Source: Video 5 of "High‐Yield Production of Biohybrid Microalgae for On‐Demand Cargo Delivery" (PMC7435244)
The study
The authors coat the single-celled, biflagellated green alga Chlamydomonas reinhardtii with the polymer chitosan and chitosan-coated iron oxide nanoparticles to make microswimmers that carry cargo, and they test coating, swimming, light response and drug delivery. The coating procedure includes centrifugation steps.

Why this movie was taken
It is a control for the handling of the cells. The algae (wild type, CC-125 mt+) are bare, with no chitosan and no nanoparticles, but were centrifuged twice at 300 × g for 1.5 min. Swimming was recorded in 2D in microfluidic channels 350 µm high and 2 mm wide, treated with Pluronic against cell adhesion; the medium is probably TAP. Single greyscale panel, apparently transmitted light, with no fluorescent marker. The frames are labelled "Real time"; no clock is printed and the frame interval is not given. Scale bar 100 µm; the field is roughly 690 µm wide. Wild-type cells average about 10 µm in diameter.

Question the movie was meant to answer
How do bare algal cells move after being centrifuged twice?

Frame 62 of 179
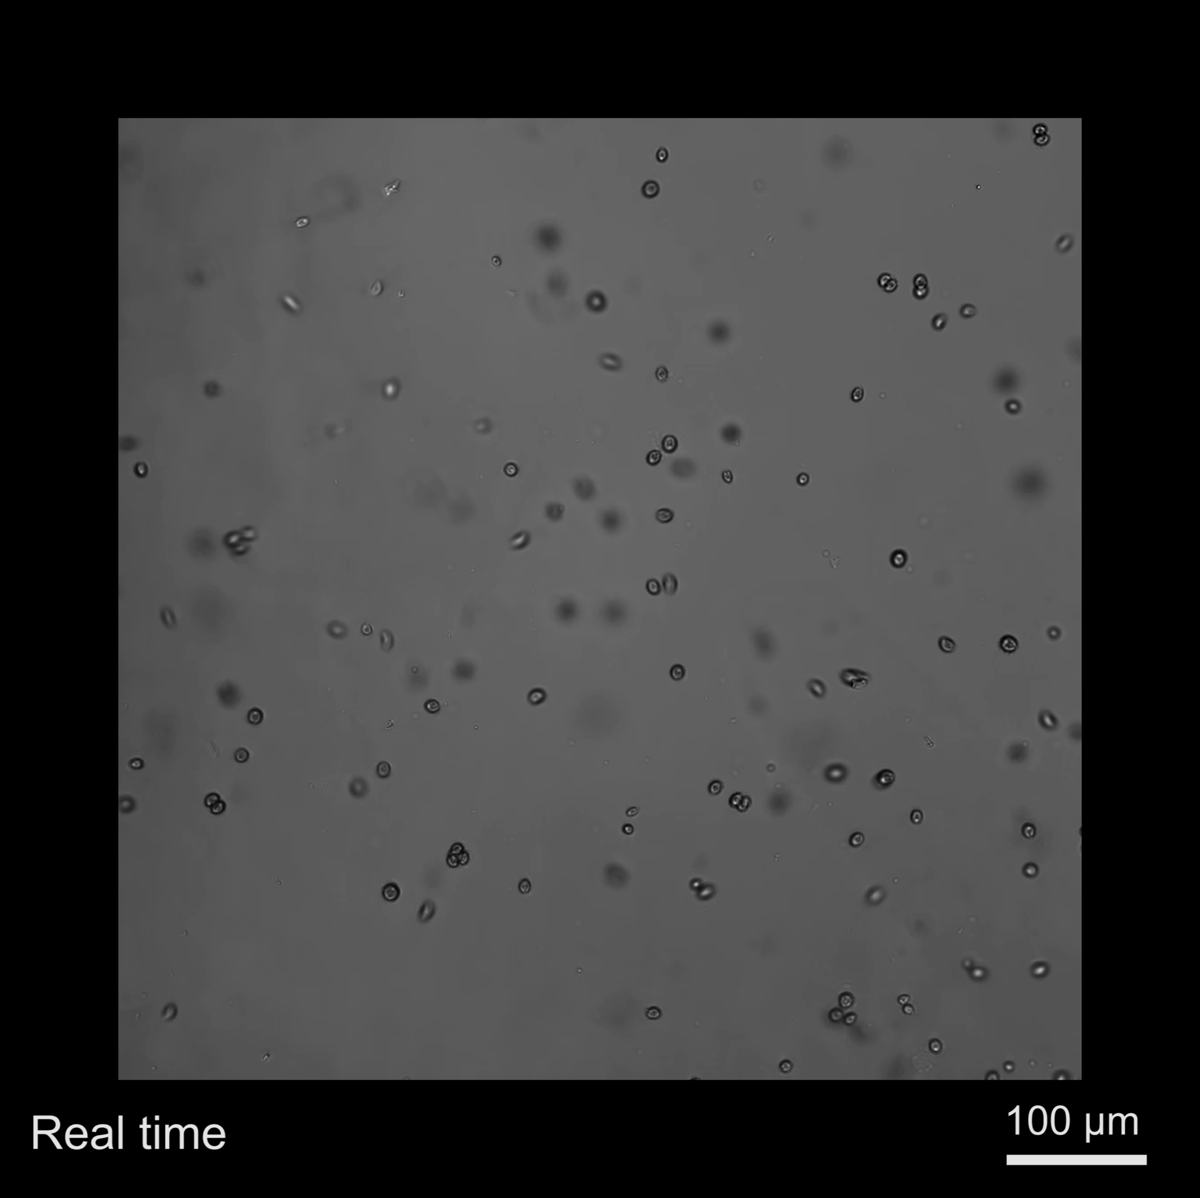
Each *Chlamydomonas* cell is a single-celled swimmer that normally pulls itself forward with two anterior flagella, beating in a breaststroke about 50 times a second. Dynein motors slide the microtubule doublets of each axoneme using ATP, and the cell body rolls as it advances, so healthy wild-type cells trace helices at roughly 100 µm/s. The control probes whether two gentle spins leave this machinery working. Packing and resuspension could shear off flagella, which cells can regrow over an hour or two, or make them stop beating or stick cells together.

At this moment the bare cells are dispersed and look structurally intact: most are separate, round to oval bodies about 8–13 µm across, with sharp outlines and internal texture, and I see no obvious widespread lysis. They occupy different depths of the channel, since many are dark blurs outside the focal plane. That fits active swimming, but also cells still sinking after loading. A minority sit in pairs or groups of three or so; these may be daughters that have not separated, cells stuck together by pelleting, or chance overlaps in depth.

The flagella are not resolved here, and one frame cannot separate swimmers from drifting or settled cells. Displacement in later frames must decide that.

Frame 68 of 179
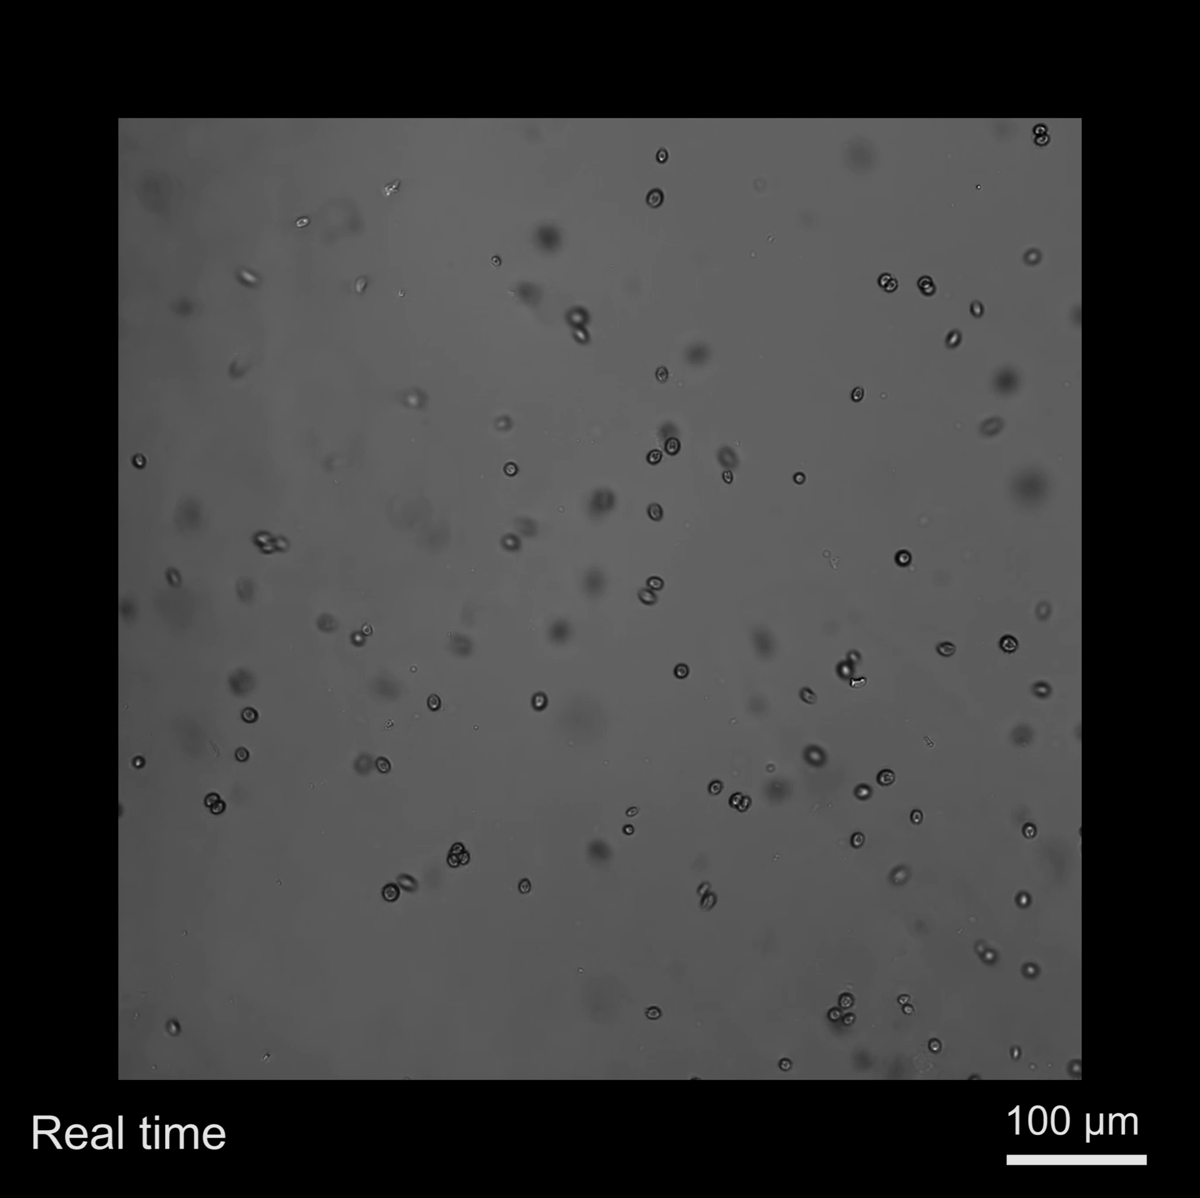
The dispersed algae are swimming: many single cells still make propulsive strokes after two spins. One elongated cell covers about 35 µm, and several others go roughly 15–25 µm, along different headings while neighbours at the same focus hold position. Bulk flow or sinking would not sort cells this way, and Brownian motion is far too weak for 10 µm bodies, so beating flagella are the best explanation, though still unresolved. At ordinary video rates these steps would suit the expected 100 µm/s or so, but the frame interval is unknown.

Many sharply focused cells barely advance. Some turn or shift a few micrometres, which could mean flagella that beat against adhesion or unevenly; the most static may be stuck, deflagellated or resting. Handling is only one possible cause.

One trio turns and travels about 20 µm together, so its members are probably attached and at least one is motile. Another trio and some pairs stay put. Elsewhere, a swimmer slips around its neighbour, so that apparent pair was chance proximity.

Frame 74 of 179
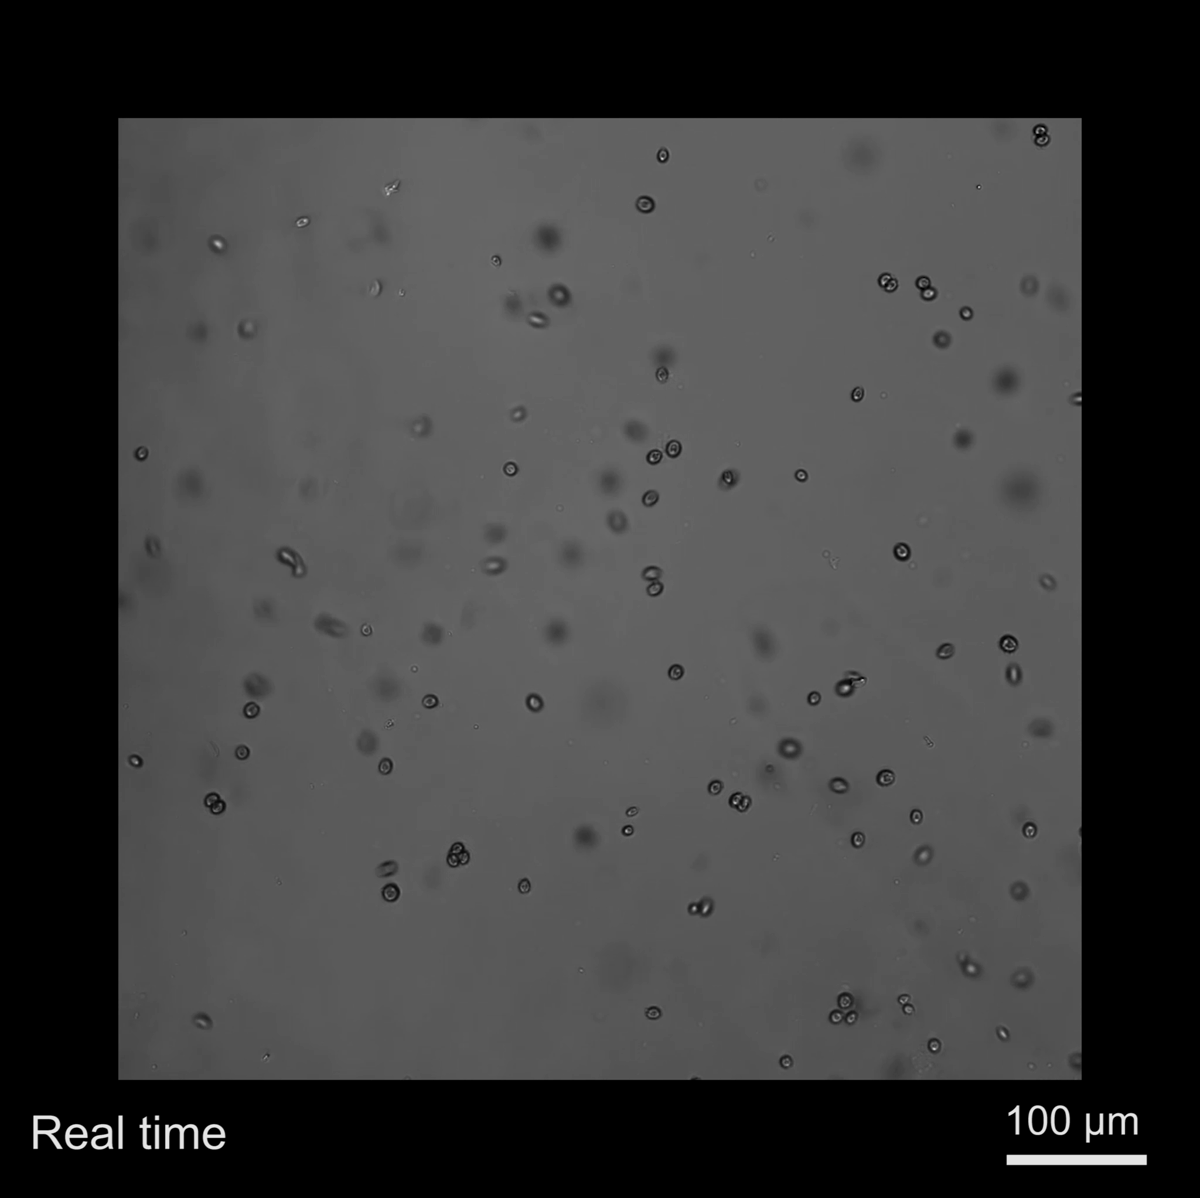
The algae keep propelling themselves, and joined cells now show where some of that thrust goes. One pair near the middle of the channel stays in contact while turning through more than 100°, yet its midpoint moves only about 6 µm. Flagella on one or both partners are probably pushing off-axis, so the force becomes torque. Another pair pivots similarly, so low displacement need not mean idle flagella. The motile trio travels a further 20 µm or so, still attached and rolling, whereas the other trios and several pairs barely move.

The fastest single cells again cover about 30 µm on differing headings, so propulsion is sustained rather than a brief burst. Two touching cells swim apart to about 25 µm, so they were probably crossing or only loosely attached. Several cells drift out of focus, which fits three-dimensional swimming and could be mistaken for lost motility in 2D tracking. A sharply focused, nearly motionless fraction persists; its cause remains unresolved.

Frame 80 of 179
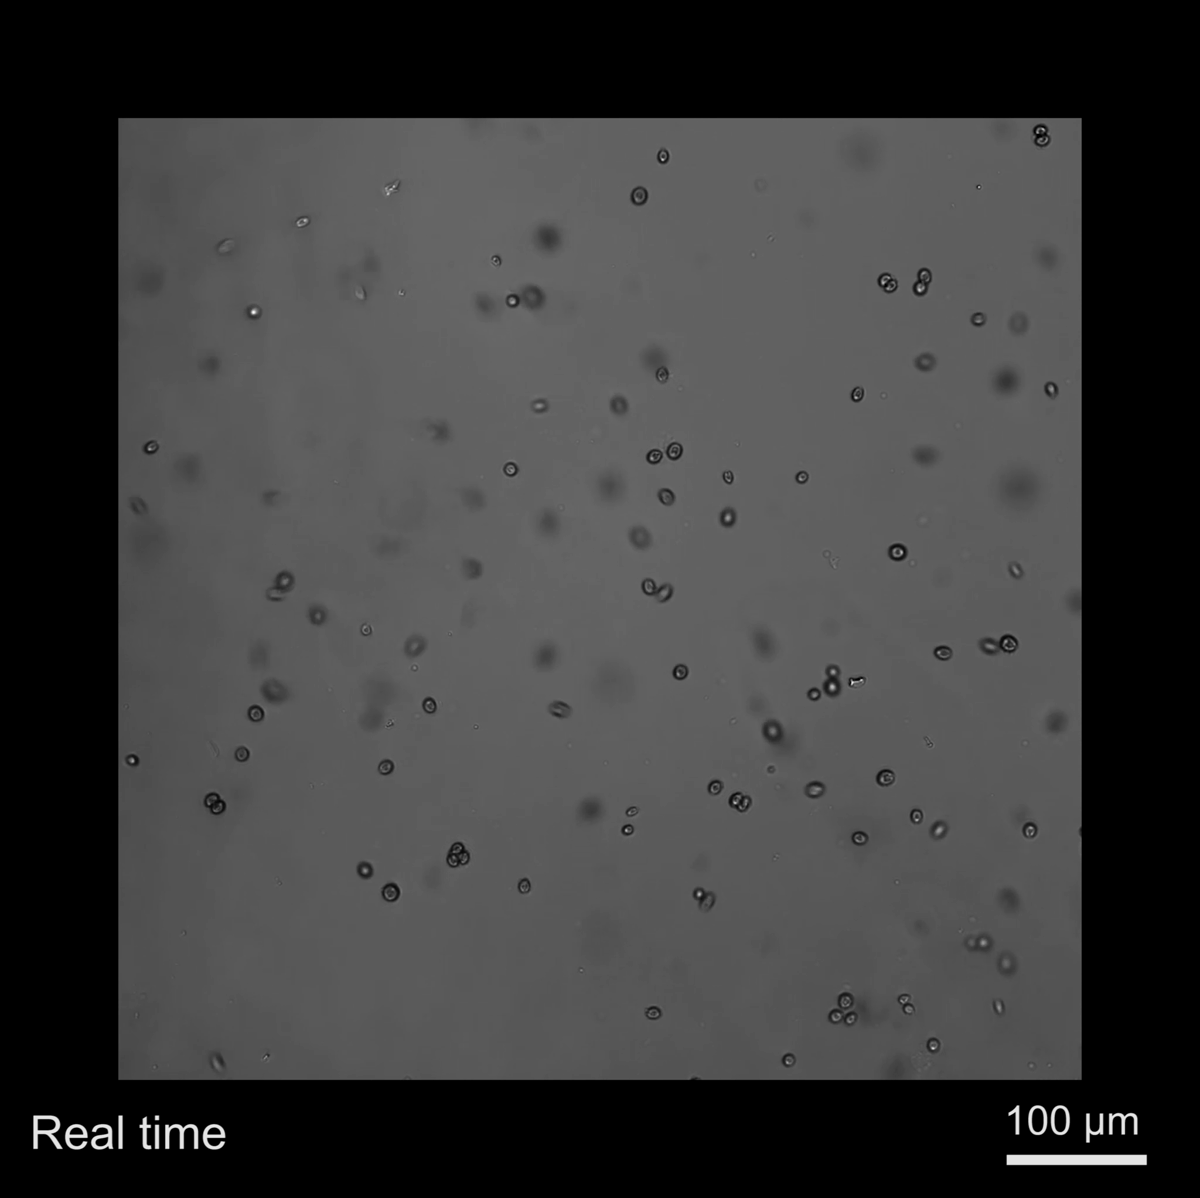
The swimming algae keep making headway in three dimensions. The fastest tracked cell covers about 32 µm, and others cover 16–28 µm on unrelated headings. Some swimmers change from oval to nearly round as they go; the cell body is ovoid, so they are probably pitching until their long axis points through the channel depth. Part of their travel is then missing from a 2D track.

Contact does not generally trap them: one cell swims off a still neighbour and ends about 28 µm away, while another curves around a still cell, though it remains close.

The central pair turns through roughly 120°, mostly because one member swings around a partner that shifts only about 4 µm. The swinging cell probably supplies the thrust, and the partner may be tethered to the wall. The motile trio, still showing only two bodies because one member is hidden behind another, travels about 18–20 µm while turning, so attachment itself does not abolish propulsion.

Two other trios and several single cells stay put, so the population remains mixed.

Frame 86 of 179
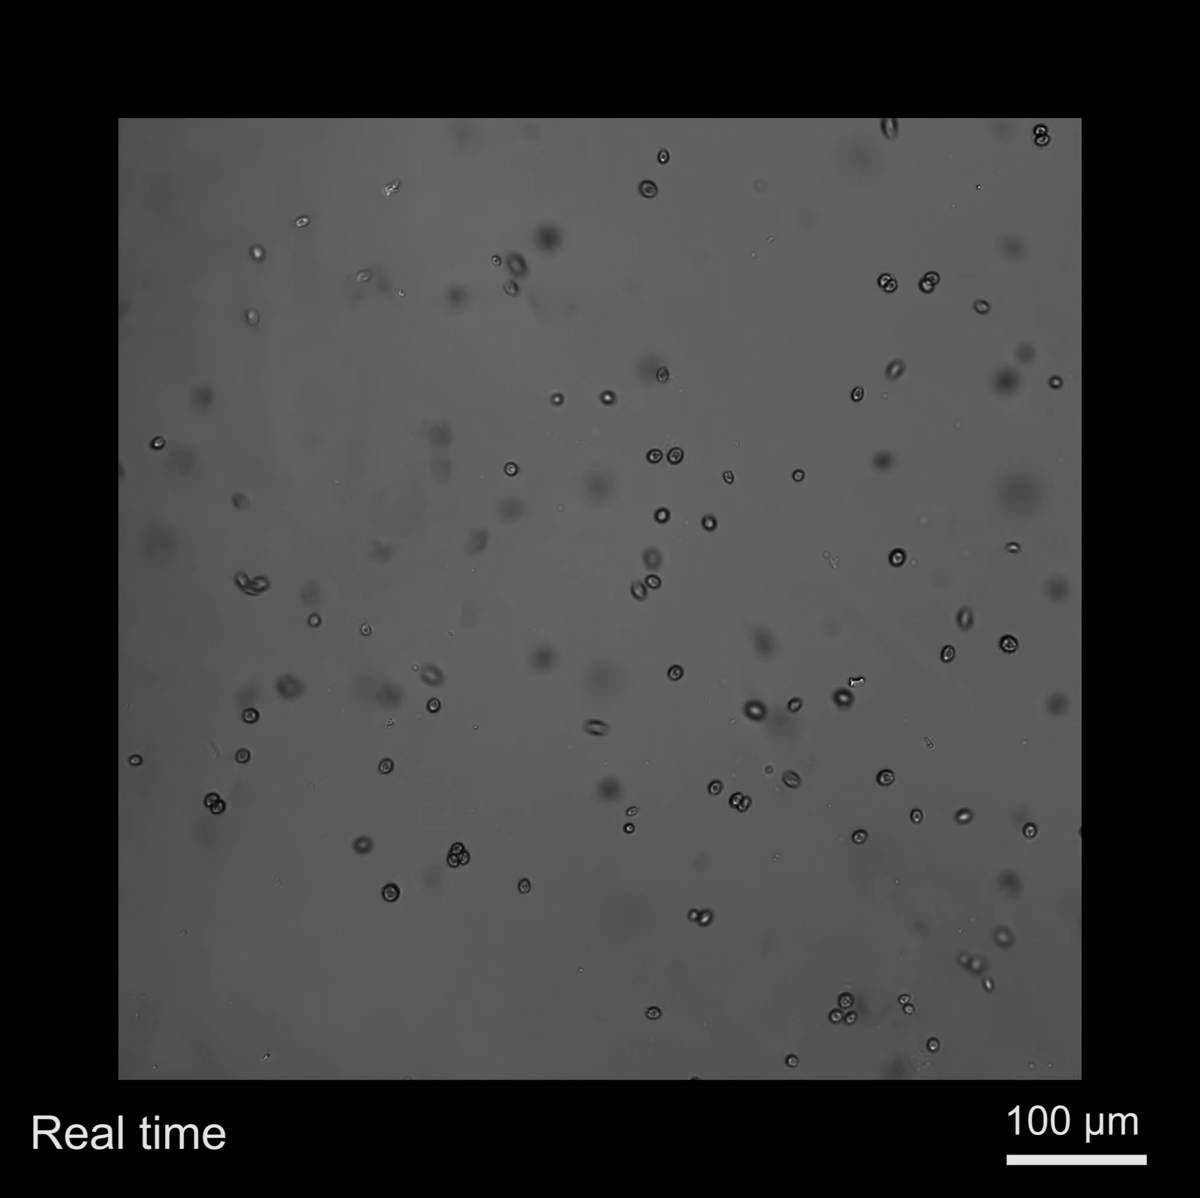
The paired cells keep converting thrust into rotation. In the central pair one cell swings steadily through about 130° around a partner that shifts only about 4 µm, much as before. Its flagella are probably beating without pause, with the partner anchored or acting as a drag.

Free swimmers still progress: the fastest cover about 30 µm on unrelated headings, and one swims clear of a motionless neighbour. A loose group of three separates, one member ending about 34 µm from the nearest still in focus, so it was not firmly bound. The motile trio advances another 20 µm or so and turns until all three bodies show again, which fits a joined group rolling as it swims.

Many stationary cells, including two trios, keep both position and sharp focus. Non-swimming cells should sink, so these probably rest on or adhere to a channel wall; whether they retain flagella is unknown.

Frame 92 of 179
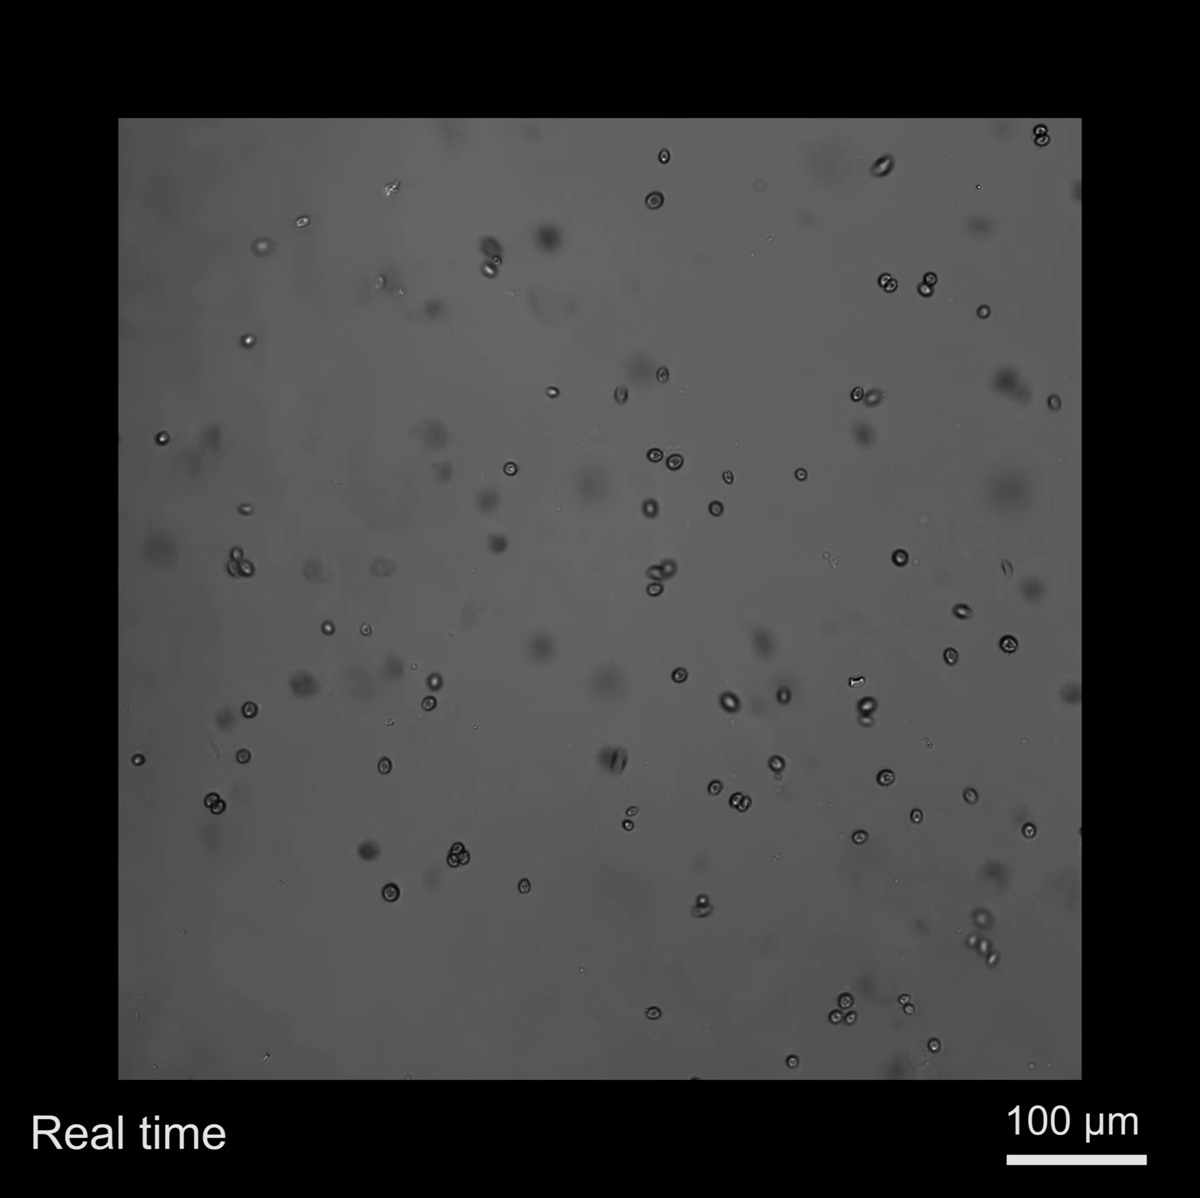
The pivoting and travelling groups are still under power. In the central pair, the outer cell swings another 125° or so in the same sense, while its partner shifts only about 5 µm. Such persistent one-way turning is best explained by continued beating with an off-centre load. The motile trio advances about 18 µm while rearranging its outline, so rolling probably continues. One apparent single swimmer now shows a second body, and the two move on together; they are probably a pair that had been stacked in depth.

Free cells cover up to about 27 µm on unrelated headings, with no clear slowing. One near-stationary cell changes from an upright oval to round to a sideways oval while moving about 6 µm and sharpening. It probably turned through the channel depth, perhaps during unequal flagellar beating, though vertical swimming would also hide its progress.

Two trios and several pairs remain fixed, so handling has not produced a uniform motile or immotile population.

